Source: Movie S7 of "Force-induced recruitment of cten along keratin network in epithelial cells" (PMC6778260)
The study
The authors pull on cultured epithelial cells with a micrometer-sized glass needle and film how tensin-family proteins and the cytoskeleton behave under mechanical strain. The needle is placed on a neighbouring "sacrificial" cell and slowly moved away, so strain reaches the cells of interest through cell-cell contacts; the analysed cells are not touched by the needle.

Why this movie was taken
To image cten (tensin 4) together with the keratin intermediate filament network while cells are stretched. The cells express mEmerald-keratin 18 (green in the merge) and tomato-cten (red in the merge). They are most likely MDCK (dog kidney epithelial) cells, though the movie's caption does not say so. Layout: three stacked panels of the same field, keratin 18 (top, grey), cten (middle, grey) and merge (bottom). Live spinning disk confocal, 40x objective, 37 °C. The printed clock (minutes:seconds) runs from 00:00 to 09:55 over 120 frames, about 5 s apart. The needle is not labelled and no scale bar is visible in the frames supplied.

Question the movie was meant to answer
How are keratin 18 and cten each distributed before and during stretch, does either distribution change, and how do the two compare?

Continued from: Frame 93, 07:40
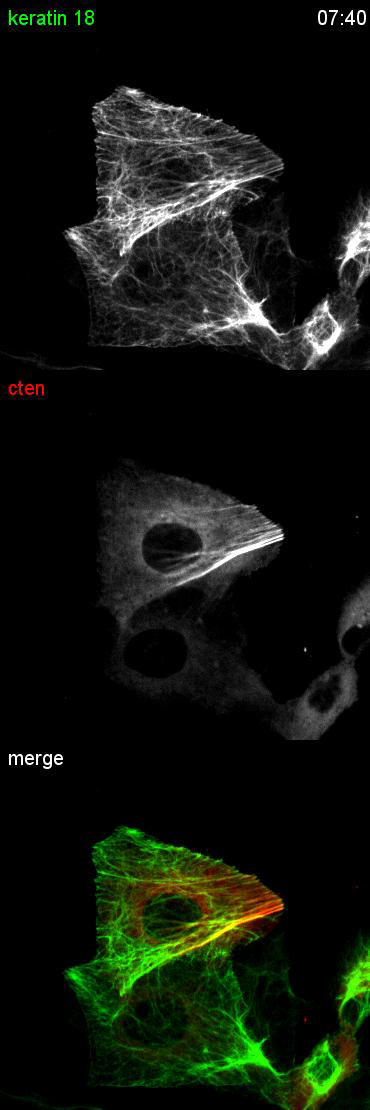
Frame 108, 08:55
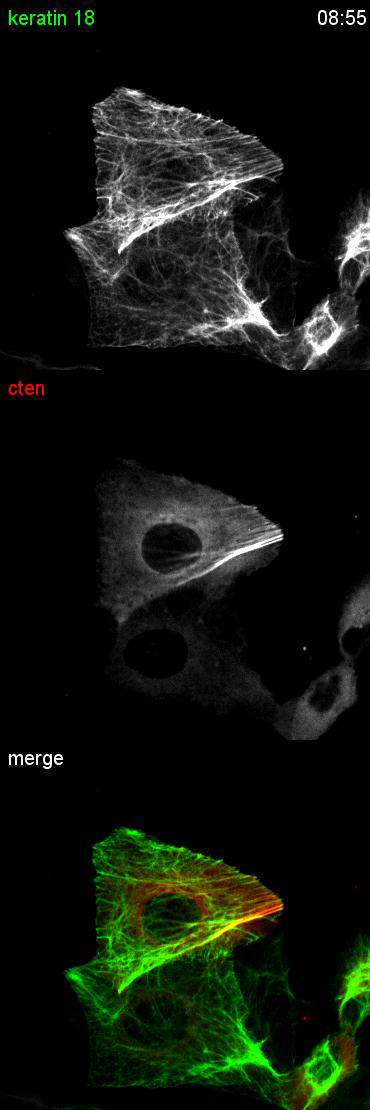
The upper cell holds its residual stretch almost unchanged for another 75 s, so its remaining pull and internal resistance appear balanced. Its flank, nucleus and anchored lower tip all keep their positions, and the long fibres stay straight, suggesting that they still carry some tension.

Cten stays concentrated on the outer fibres, but the middle of the main streak, beneath the nucleus, falls by about a fifth and the inner stretch by about a seventh. The unstretched neighbours bleach by only about 5%, and the upper cell's diffuse cten stays level, so most of this loss is probably unbinding into the cytoplasm. It continues without further shortening, as expected if tension in the fibres relaxes at constant length or if cten's release is simply slow.

Keratin keeps its mesh, its thick bundles and the cten-poor hooked strand, with no clear reorganisation, and it does not thin beneath the fading streak. This again separates cten's occupancy from the amount of keratin, though not from unlabelled actin.

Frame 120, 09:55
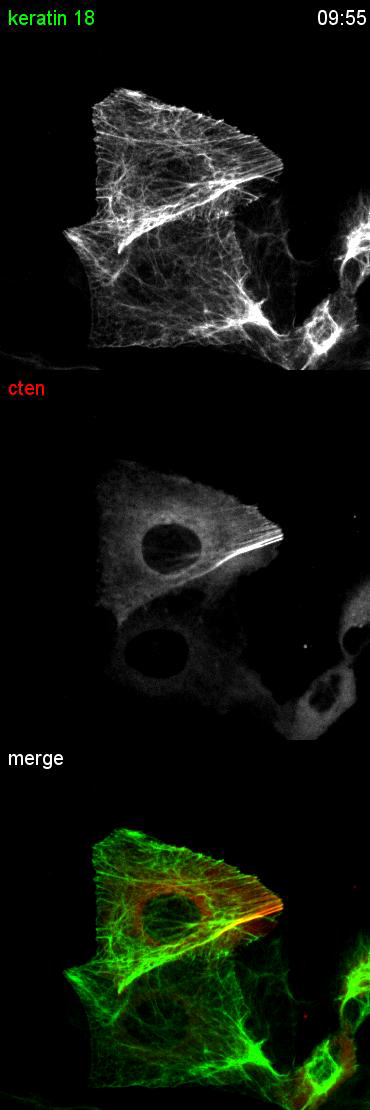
The upper cell stays in its residual stretch to the end of the movie. Its flank and anchored lower tip barely move, so pull and resistance remain roughly balanced, but the nucleus has kept rounding, from about 1.8 times as long as wide just after the recoil to about 1.3, so strain inside the cell has continued to ease. Cten still marks straight fibres from beneath the nucleus to the flank, about five minutes after the recoil. The middle of the main streak loses another fifth in this last minute, far more than the neighbours' bleaching, while the upper cell's diffuse cten stays level, consistent with continued slow unbinding. The lower cell's cten is again almost wholly diffuse.

Keratin keeps its mesh and thick bundles, including where cten has faded. Over the whole movie, strain straightened and carried along an existing keratin network, whereas cten moved from a diffuse pool onto loaded fibres within seconds and then left them over minutes as load fell. Cten's fibres follow keratin throughout, but not every keratin bundle carries cten, so load as well as keratin seems to set the pattern. Actin is not shown, and the cell was never fully unloaded to test complete reversibility.

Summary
Keratin filaments spread load through epithelial cells, and cten behaves here as a mobile protein that decorates the loaded part of that network. At 00:00 the upper cell has a keratin mesh and mostly diffuse cten. As its flank is pulled, keratin straightens (00:20 to 00:25), then cten streaks appear on the outer ends of keratin filaments (00:30 to 00:40). Cten runs past the nucleus by 01:00 and extends toward the anchored lower tip by 01:10, while the diffuse pool falls. It remains through slow creep to 04:00, although its inner lines weaken. After a sideways jolt (04:05) and renewed pull (04:10 to 04:40), some inner lines sharpen again. The cell recoils abruptly by 04:50 without immediate cten loss, then relaxes and settles after about 06:00. Cten then leaves the inner and middle fibres over minutes, while the upper cell's diffuse level holds steady; outer fibres stay marked to 09:55. Keratin's network is pulled and reoriented throughout, without comparable gain or loss.

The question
The movie answers the distribution question clearly: keratin 18 is filamentous before and during stretch and mainly realigns, whereas cten changes from mostly diffuse (00:00) to fibrous (00:40, 01:10, 04:00). For the comparison, cten's fibres follow keratin on the outer fibres, the main bundle and the thin filaments across the nucleus, so the simplest reading is recruitment along a loaded subset of keratin. Cten-poor bundles do not argue against this if tension is required. Reviews describe cten as accumulating along tension-bearing keratin fibres (PMC12383349) or keratin filaments under force (PMC10305691), citing this study. Its other movies point the same way: fibres still form in a cell marked +CD (presumably cytochalasin D, which disrupts actin), cten streaks part company with many zyxin-marked ones under stretch, and cten disappears where a keratin 18 fibre thins and gaps. This movie alone lacks actin and tension readouts. Reversibility is only partly shown (05:10, 09:55), because stretch remains.

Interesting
First, the upper cell's diffuse cten roughly halves relative to unstretched small neighbours between 00:40 and 04:40, then recovers part of that relative loss after recoil. Bleaching should affect both alike, so binding probably drains the soluble pool and release refills it, although stretch could thin the cell and recoil thicken it. Confidence is moderate. A co-expressed soluble reporter would test this.

Second, cten appears within seconds but lingers for minutes after recoil. In another movie of the study, streaks in a released cell also fade over several minutes. Binding may be fast and release slow, or residual tension may hold it. Persistence is clear; its cause is uncertain. FRAP during stretch and after full unloading would separate these.

Third, the first and brightest streaks form on some spokes of the keratin hub while equally thick spokes beside them stay cten-poor. Tension may expose binding sites on selected filaments, perhaps near desmosomes. The pattern is clear, the mechanism speculative. Labelling actin and desmoplakin, cutting single bundles by laser, and comparing keratin loss with actin disruption would test it.

